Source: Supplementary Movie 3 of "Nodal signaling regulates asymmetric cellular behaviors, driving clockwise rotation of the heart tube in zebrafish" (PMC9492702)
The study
The authors film the early heart in living, anaesthetised zebrafish embryos, during the period when a flat disc of heart muscle cells becomes a tube. They follow individual cells and the shape of the tissue, and test what left-sided Nodal signalling does in this process.

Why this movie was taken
It is part of the basic description of cell behaviour, in a Tg(myl7:EGFP-CAAX) embryo with no morpholino treatment mentioned. Membrane-targeted GFP (shown in grey) marks the outlines of heart muscle cells only. Coloured dots mark individually tracked cells. Four neighbouring cells are overlaid in colour, two green and two magenta; the colours are added by the authors and are not a reporter. Left panel: the whole field, dorsal view, anterior to the top. Right panel: enlargement around the coloured cells. Volume-rendered confocal stacks (2 µm steps), one every 10 min, starting at 19–20 hours post-fertilization; the printed clock runs from 0 to 550 min. No scale bar is seen in the supplied frames.

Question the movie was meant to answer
How do individual heart muscle cells behave, in position relative to their neighbours and in shape, during this period?

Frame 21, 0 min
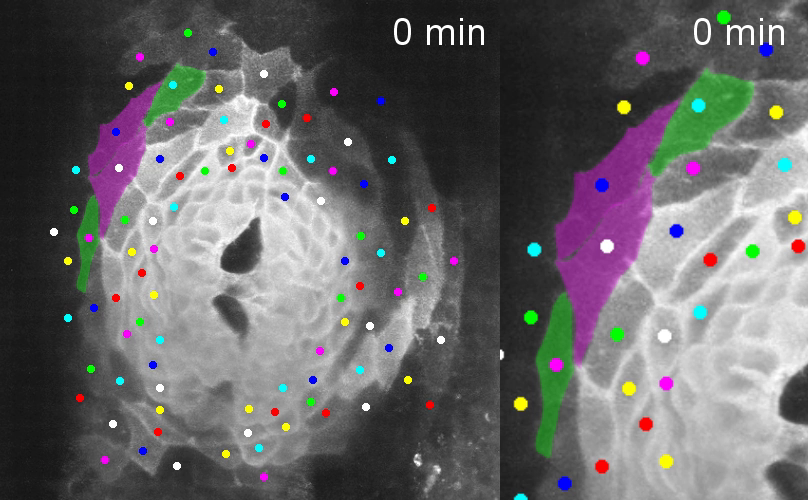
The zebrafish heart at this stage is a disc of cardiomyocytes, an epithelial sheet formed when left and right heart fields meet and fuse at the midline. Known fate maps place future ventricle cells around the centre and future atrial cells toward the rim. Over the next hours the disc normally becomes a tube while moving and rotating asymmetrically, and left-sided Nodal is known to bias that movement. The sheet could reshape through neighbour exchange, changes in cell shape, or both; tracking cells with visible membranes can separate these.

Here the two fields have already joined into a continuous ring around a central opening, seen as two gaps in the myl7-driven membrane signal. Inner cells are small and tightly packed, whereas many outer cells are broader or stretched along the rim. Peripheral cells are dimmer, and several tracked positions lie where signal is barely visible, probably because cells there have only recently switched on myl7, although depth could also dim them.

On the embryo's left margin, the four chosen cells form a chain along the rim. The two magenta cells share a border and keep the green cells apart, one anterior and one posterior. This starting arrangement would reveal any later exchange of contacts.

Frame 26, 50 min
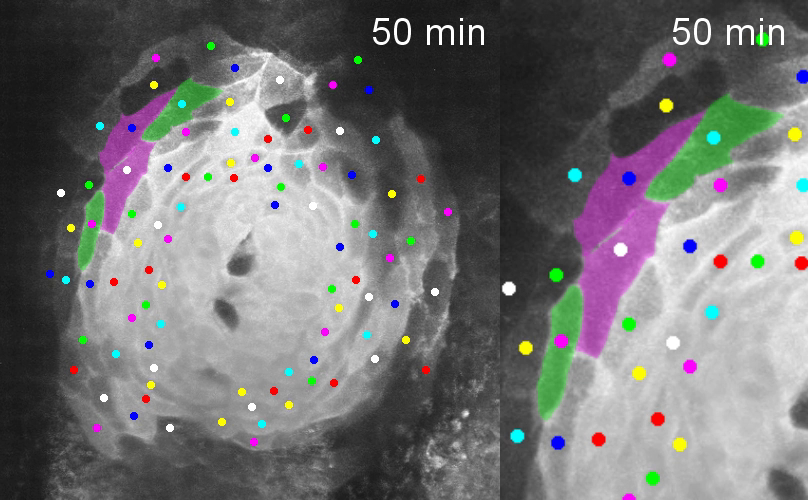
Rim cardiomyocytes on the embryo's left are beginning to exchange neighbours. The anterior green cell wedges posteriorly along the inner side of the anterior magenta cell. By 30-40 min its narrow tip has become a blunt end against the posterior magenta cell, and it holds that contact at 50 min. The magenta cells still touch, but their border is shorter and the green cells are closer, mainly because the anterior one advanced. This looks like early intercalation, probably driven by actomyosin shortening the magenta border, though active crawling or tissue tension could also contribute.

The disc is also compacting. Posterior and lateral rim cells move anteriorly while the anterior rim shifts slightly back, and the central openings shrink, the anterior one most. Both flanks move anteriorly, so no clear rotation shows yet.

More peripheral cells now show myl7-driven signal, making a ring around one still-dark tracked cell next to the magenta pair. This supports recent or ongoing cardiomyocyte differentiation at the rim.

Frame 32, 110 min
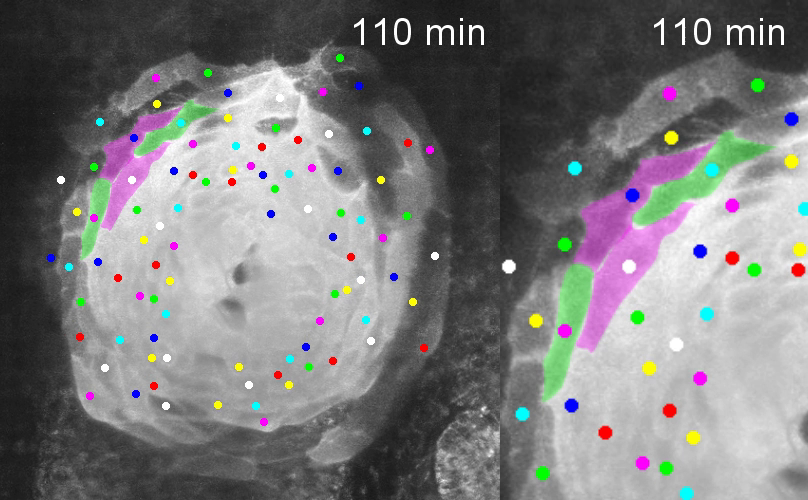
The left rim cardiomyocytes are well into a neighbour exchange, though it is not complete. The posterior green cell gains contact with the anterior magenta cell by about 70-80 min, so each green cell now touches both magenta cells. The magenta border changes little until about 70 min, then shortens as the green cells converge along the rim. They do not yet touch.

The cells also deform: the anterior green cell narrows while the posterior magenta cell extends forward along its inner side, leaving the green cell wedged between the pair. That suggests cells slide and wedge past one another, probably alongside actomyosin-driven border shortening; membrane signal alone cannot separate these. If completed and repeated, such exchanges would shorten the disc's circumference, which should help it form a tube.

Posterior and both lateral margins keep moving anteriorly while the anterior rim moves back, and the openings shrink. Right outer cells advance at least as far as left ones, so leftward-biased rotation is still not evident.

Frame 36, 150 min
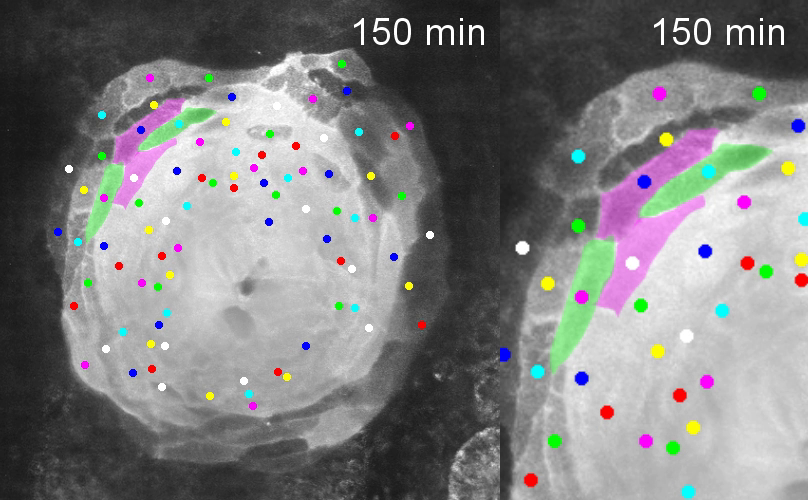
The exchange among the left rim cardiomyocytes continues but stays unfinished: the magenta border shortens by nearly half, fastest around 130-140 min, while the green cells draw closer without touching. The approach now comes mainly from behind. The posterior green cell slides forward along the outer flank of the posterior magenta cell, whose tracked position hardly moves even as its rear end pulls up and becomes blunt. The anterior magenta cell also advances, past a nearly stationary anterior green cell. Outer cells therefore seem to shear forward over inner ones, so border shortening may partly reflect tissue-scale motion as well as local contractility.

Outer cells on both flanks still advance similarly. Farther in, left cells edge anteriorly and several right ones hold or slip posteriorly, a possible first hint of clockwise rotation in dorsal view, but too small to be sure.

Outlines of anterior and left peripheral cells become clearer, consistent with continuing myl7 activation, while dark cells persist beside the magenta pair.

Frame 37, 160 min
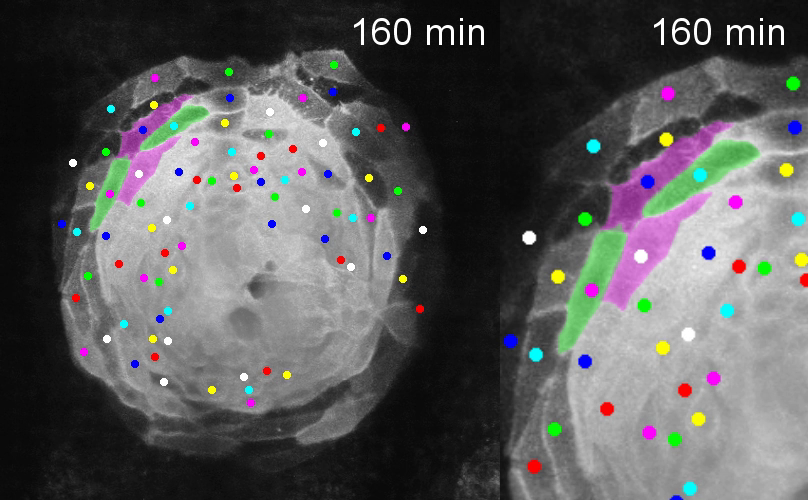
The neighbour exchange on the left rim keeps going at about the pace of the preceding 40 min: the magenta border loses roughly another quarter to a third of its length in 10 min and is now a short junction between the two green cells, which still do not touch. The gap closes mainly from behind. The posterior green cell slides forward, while the anterior green cell's rear tip holds its place and its front end pulls back, so the cell shortens. The posterior magenta cell now moves forward too. Junction shrinkage therefore accompanies shape change, probably combining actomyosin contraction with sliding; an abrupt display change at this time makes fine outline differences less certain.

Outer cells on both flanks keep moving anteriorly or inward. Left inner cells edge forward and right ones mostly hold, but anterior inner cells shift slightly leftward, so any clockwise turning is still tiny.

At the right posterior margin, membranes now converge on a bow-tie-shaped pinch, and many tracked cells just inside it have dropped out of view since about 110 min. The rim there may be starting to fold under; in other zebrafish embryos heart tube formation begins with such an involution on the right side of the disc (PMC8230053).

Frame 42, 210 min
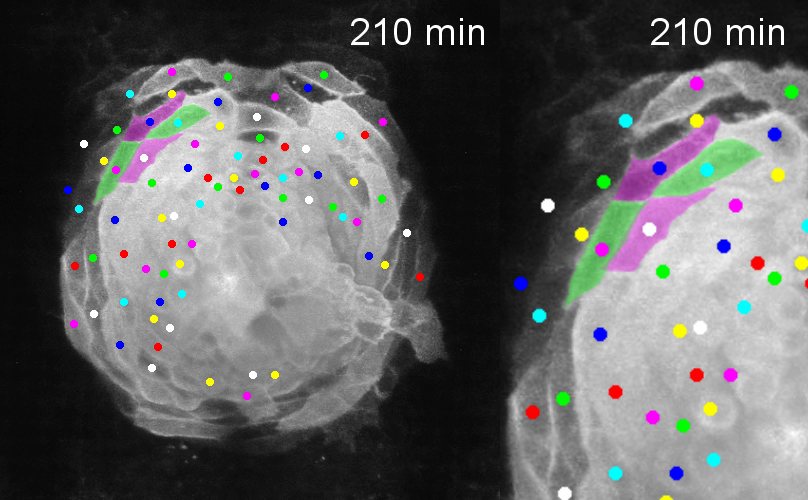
The neighbour exchange on the left rim reaches its turning point and then wavers. By about 170-180 min the magenta border has shrunk almost to a point, and at 190 min the tips of the green cells briefly meet. By 200-210 min the magenta cells touch again at a very short border, so the first green contact does not last. Meanwhile the anterior magenta cell becomes shorter and broader, and the posterior magenta cell draws in its rear. Shape change therefore continues while contacts flicker; growth of the new junction may be limiting.

A left-right difference now appears. Left rim and inner cells advance anteriorly, while most right flank cells move toward the midline with little net advance. The tracked cells turn clockwise in dorsal view by about 2 degrees on average, the first clear rotation, although convergence is the larger component.

On the right posterior margin, a cluster of cardiomyocytes bunches up, its membranes converging, and protrudes outward from about 180-190 min. This may be local contraction or folding under of the rim. The two central openings do not close: they persist as dim hollows that slide toward the right and posterior, toward this cluster, faster than most tracked cells. The apex of the disc is probably tilting to the right, as described in other zebrafish embryos (PMC8230053).

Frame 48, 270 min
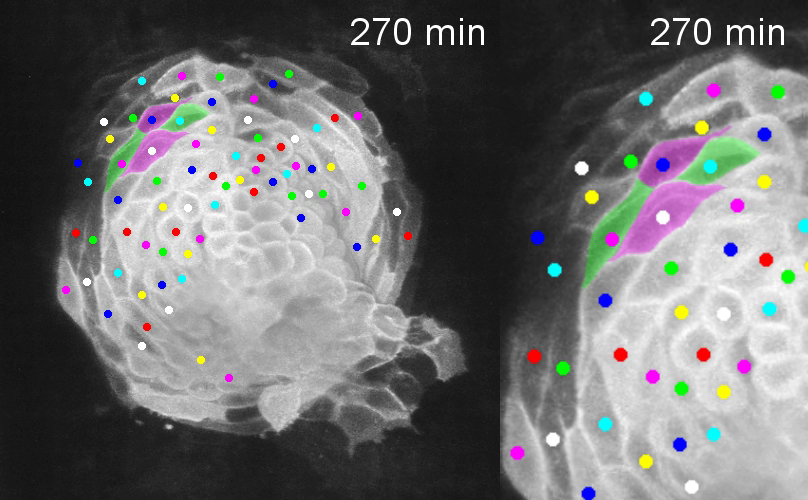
The exchange among the left rim cardiomyocytes goes backward for now. The four cells hover near a four-way junction until about 250 min, then the magenta cells regain a short border that separates the green pair at 260-270 min. The anterior green cell draws in its rear and becomes shorter and rounder, so the contact looks reversible rather than simply slow. Meanwhile, the posterior magenta cell broadens into a diamond as its rear advances. The group compacts mainly because its posterior members catch up with nearly stationary anterior ones.

Right outer cells now advance anteriorly alongside left ones while also moving toward the midline, and left cells still advance somewhat farther. The tracked cells keep turning clockwise, by about 2 degrees again, so a slow twist continues within a larger anterior convergence. The last 10 min moves nearly twice as fast as before, together with an abrupt rendering change, so that speed is uncertain.

That change also reveals small, rounded, bulging cells in the centre, but not when they took that shape. A faint hollow, probably the former opening, still lies to their right and posterior. On the right posterior margin, flat, ragged-edged cells become clearer from about 220 min, probably through myl7 activation, spreading, or both.

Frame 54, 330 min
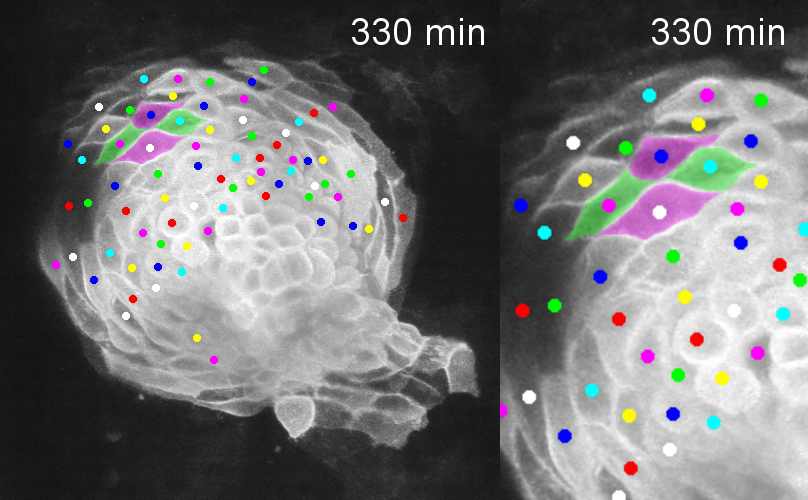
The left rim exchange swings back toward completion: the magenta cells still touch at 280 min, but the green cells meet between them at 290 min and again at 320 min, and at 330 min all four lie almost at one point. Contacts therefore switch within tens of minutes, and the new green contact is too short to call stable. The posterior green cell drives much of the approach. It pulls in its long tail, most clearly between 290 and 310 min, then reorients from along the rim toward left-right. The posterior magenta cell lies the same way, reaching inward behind the anterior green cell. Contractility at the rear and tissue shear probably act together.

Around them, left outer cells advance anteriorly farther than right ones, while anterior outer cells move leftward and several inner cells shift slightly right. Rim and centre thus slide in opposite directions, consistent with a disc becoming a cone that tilts with its rim toward anterior-left; any clockwise turn is again only 1-2 degrees, so this is not rigid rotation. Left flank cells lose visible signal as they advance, probably because they move deeper. At the right posterior margin, cells stretch farther outward.

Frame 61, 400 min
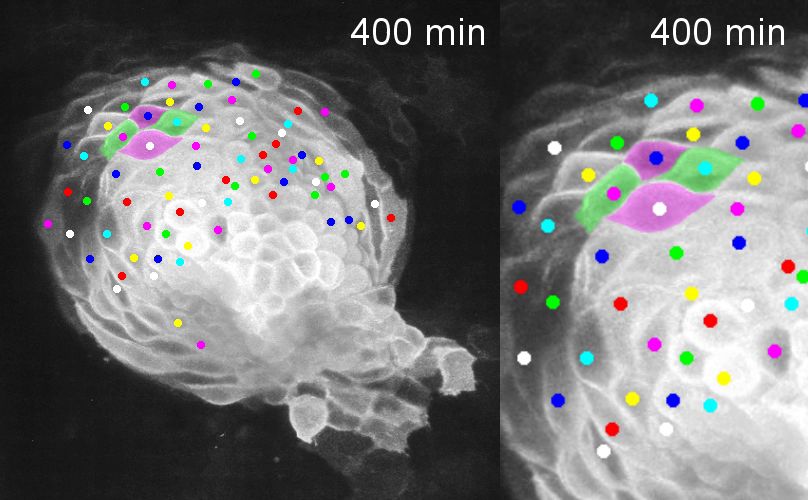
The left rim cells compact without settling into a new arrangement. The posterior green cell draws in its tapered rear, ending short and blunt by 400 min, while both magenta cells shorten. Contractility probably contributes, although tissue curving away from view would also foreshorten them. The green cells are still in contact at 340 min, but that contact is lost: from about 360 min they lie slightly apart, and the magenta cells again share or nearly share a short border. Contact in this quartet is therefore reversible, within the limits of so small a junction.

At tissue scale, the tilt continues. Left posterior outer cells advance most, posterior cells move anterior-left, and right outer cells shift mainly toward the midline, while several inner cells drift right. This supports a leaning cone over rigid rotation. A sharper boundary now separates bright inner cells from the dim left flank, probably where the rim bends deeper. The right posterior protrusion spreads more slowly, and a faint cell outline appears beyond its tip by 400 min, probably a cell that has newly switched on myl7.

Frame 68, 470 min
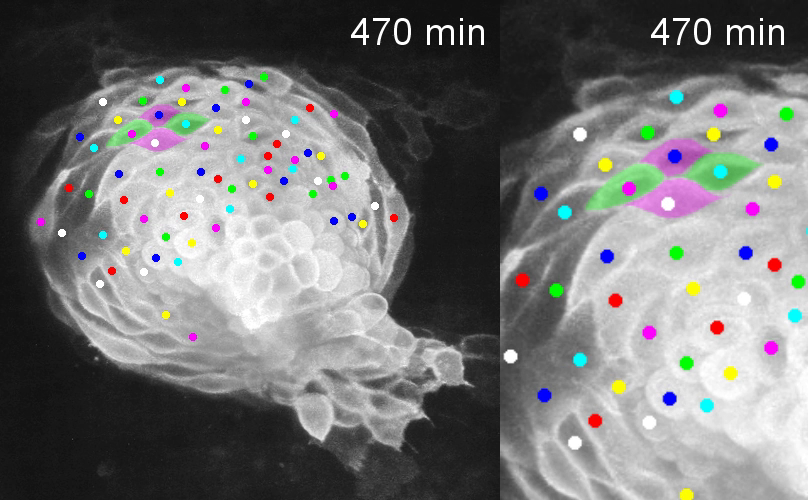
The outer cardiomyocytes now turn clockwise in dorsal view around a comparatively still centre. From about 420 min, left rim cells advance and move toward the midline, anterior ones move rightward and posterior ones leftward and anteriorly, while many inner cells stay close to their places. Because the centre stays put, embryo drift is unlikely. This revises my preference for leaning alone: the rim seems to twist relative to the centre as the disc becomes a tube. Right outer cells barely move, so it is not rigid rotation. Left Nodal probably biases the twist, but this embryo alone cannot test that.

The four left rim cells travel together and still meet near one point, without a clear green-green border. The posterior magenta cell shortens and the posterior green cell turns further toward left-right, probably through contraction, shear, and foreshortening as the sheet curves.

At the right posterior margin, cells end in sharper points, suggesting protrusion or stretching by tension.

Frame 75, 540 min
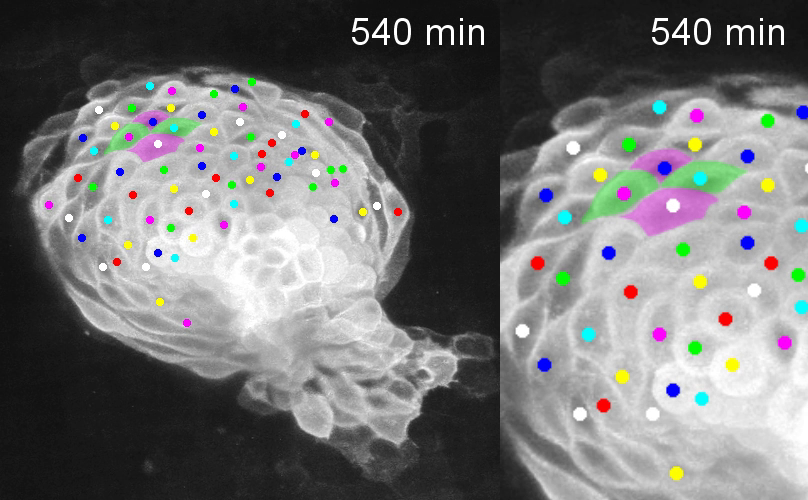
The exchange among the left rim cardiomyocytes tips once more toward completion: at 540 min the green cells appear to share a short border that separates the magenta pair, which still touched at 530 min. The posterior magenta cell broadens as it detaches. Contractility plus the tissue's compaction could extend this junction, but it rests on one frame, and earlier contacts did not last.

The left flank keeps advancing, mostly after 500 min, while the anterior rim moves leftward and slightly back, steadily from about 500 min. Many inner cells drift little or slightly leftward, less than the anterior rim, so embryo drift alone is unlikely. The clockwise turning I described at 470 min is therefore not sustained; leaning and convergence of the rim over the centre fit this interval better.

The outermost protruding right posterior cells stay nearly in place while tracked posterior rim cells move anteriorly, so this region may be anchored or under tension. Weakly labelled flat cells persist beyond its tip, brighter than when they first showed, probably through continuing myl7 activation or spreading at the edge.

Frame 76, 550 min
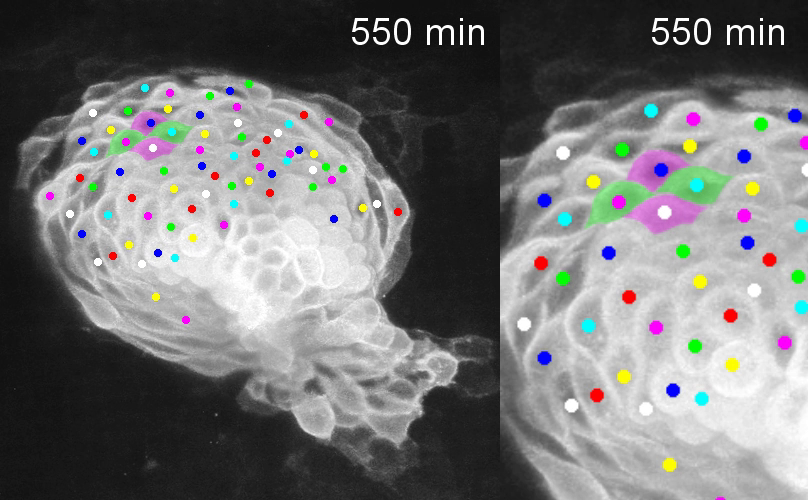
The neighbour exchange on the left rim is still undecided at the end of the movie: the narrow tips of the green cardiomyocytes nearly meet, but the anterior magenta cell's point reaches in between, so all four cells lie almost at one point again. The magenta cells started with a long shared border, so contacts have been rearranged over about nine hours, slowly and with reversals.

The posterior magenta cell now looks smaller, so the broadening I linked to its detachment was not sustained, while the anterior magenta cell becomes taller front to back. Junctional contractility could contribute, but tilting of the curved sheet could also change these outlines.

Posterior rim cells still advance anteriorly and leftward as anterior cells slip leftward and slightly back, while the left flank, many central and right-edge cells hold. This again fits convergence and leaning better than steady clockwise rotation. Overall, cell rearrangement and shape change accompany remodelling of the disc into a compact dome; a lumen is not resolved.

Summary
The early zebrafish heart is an epithelial disc that becomes a tube by shortening its rim while the tissue turns, leans and lengthens. At 0 min, cardiomyocytes already encircle a central opening, seen as two gaps. By 150 min the rim compacts and the openings narrow; from 160 min they slide toward the right and posterior as dim hollows and fade by about 270 min, which suggests that the apex tilts right.

On the left rim, four cells start in a chain, green–magenta–magenta–green. Green cells wedge between the magenta pair from 50 min, and the magenta border shrinks almost to a point by 170–180 min. Contact then switches back and forth: the green cells meet at 190, 290–340 and 540 min, and the magenta cells touch again in between. At 550 min all four lie nearly at one point. The chain has become a compact cluster, shorter along the rim and two cells deep.

From 160 to 470 min the tracked cells turn clockwise by about 12 degrees on average, then stop. Left cells advance, posterior cells move anterior-left, and inner cells move less, so twist, convergence and leaning combine; it is not rigid rotation. Other studies report 30–36 degrees (PMC8230053), but many right posterior tracks are lost here, so 12 degrees may be an underestimate. Actomyosin contractility probably contributes, but this movie does not show forces or a lumen.

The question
Partly answered. Cardiomyocytes travel with their tissue while changing contacts. The magenta cells share a long border at 0 min, touch both green cells at 150 min and meet at or near a point from 170 to 550 min. Loss of the long magenta border is clear; a lasting green border is not shown. The cells also change from long, rim-aligned outlines (0–150 min) to shorter, diamond-like ones (400–550 min). Both green cells end at about half their starting length or less, though curvature foreshortens them. Rearrangement and shape change therefore occur together. One followed quartet cannot show how common this is, and without perturbation the movie cannot test Nodal's role.

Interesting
1. The four-way junction persists for hours, and contacts reverse. Junction growth, rather than shrinkage, may limit exchange. High confidence in the stall, moderate in reversal because the junction is so small. Test: image junctions at higher resolution with a myosin reporter, and cut them by laser to measure tension.

2. Right posterior cardiomyocytes pinch together at 160 min, protrude from about 180–190 min, then largely hold their place while the tracked rim moves away (270–550 min). The openings slide toward them and tracked cells beside them vanish, so the rim may fold under here, next to the future arterial end. A right-sided involution and an anchored outflow end are described in other embryos (PMC8230053); in a spaw morphant filmed in the same study, similar flat cells surround a midline tube end. High confidence in the protrusion, moderate in its link to the arterial end, low in anchoring. Test: resolve depth in side views, label extracellular matrix and ablate these cells.

3. Central cells appear small, rounded and bulging by 270 min, when the rendering changes, and remain so at 550 min. Probable ventricular precursors may be thickening or being compressed. Moderate confidence in the shape, low in its timing or cause. Test: measure cell volume and height in 3D, using a ventricular marker and mosaic myosin inhibition.

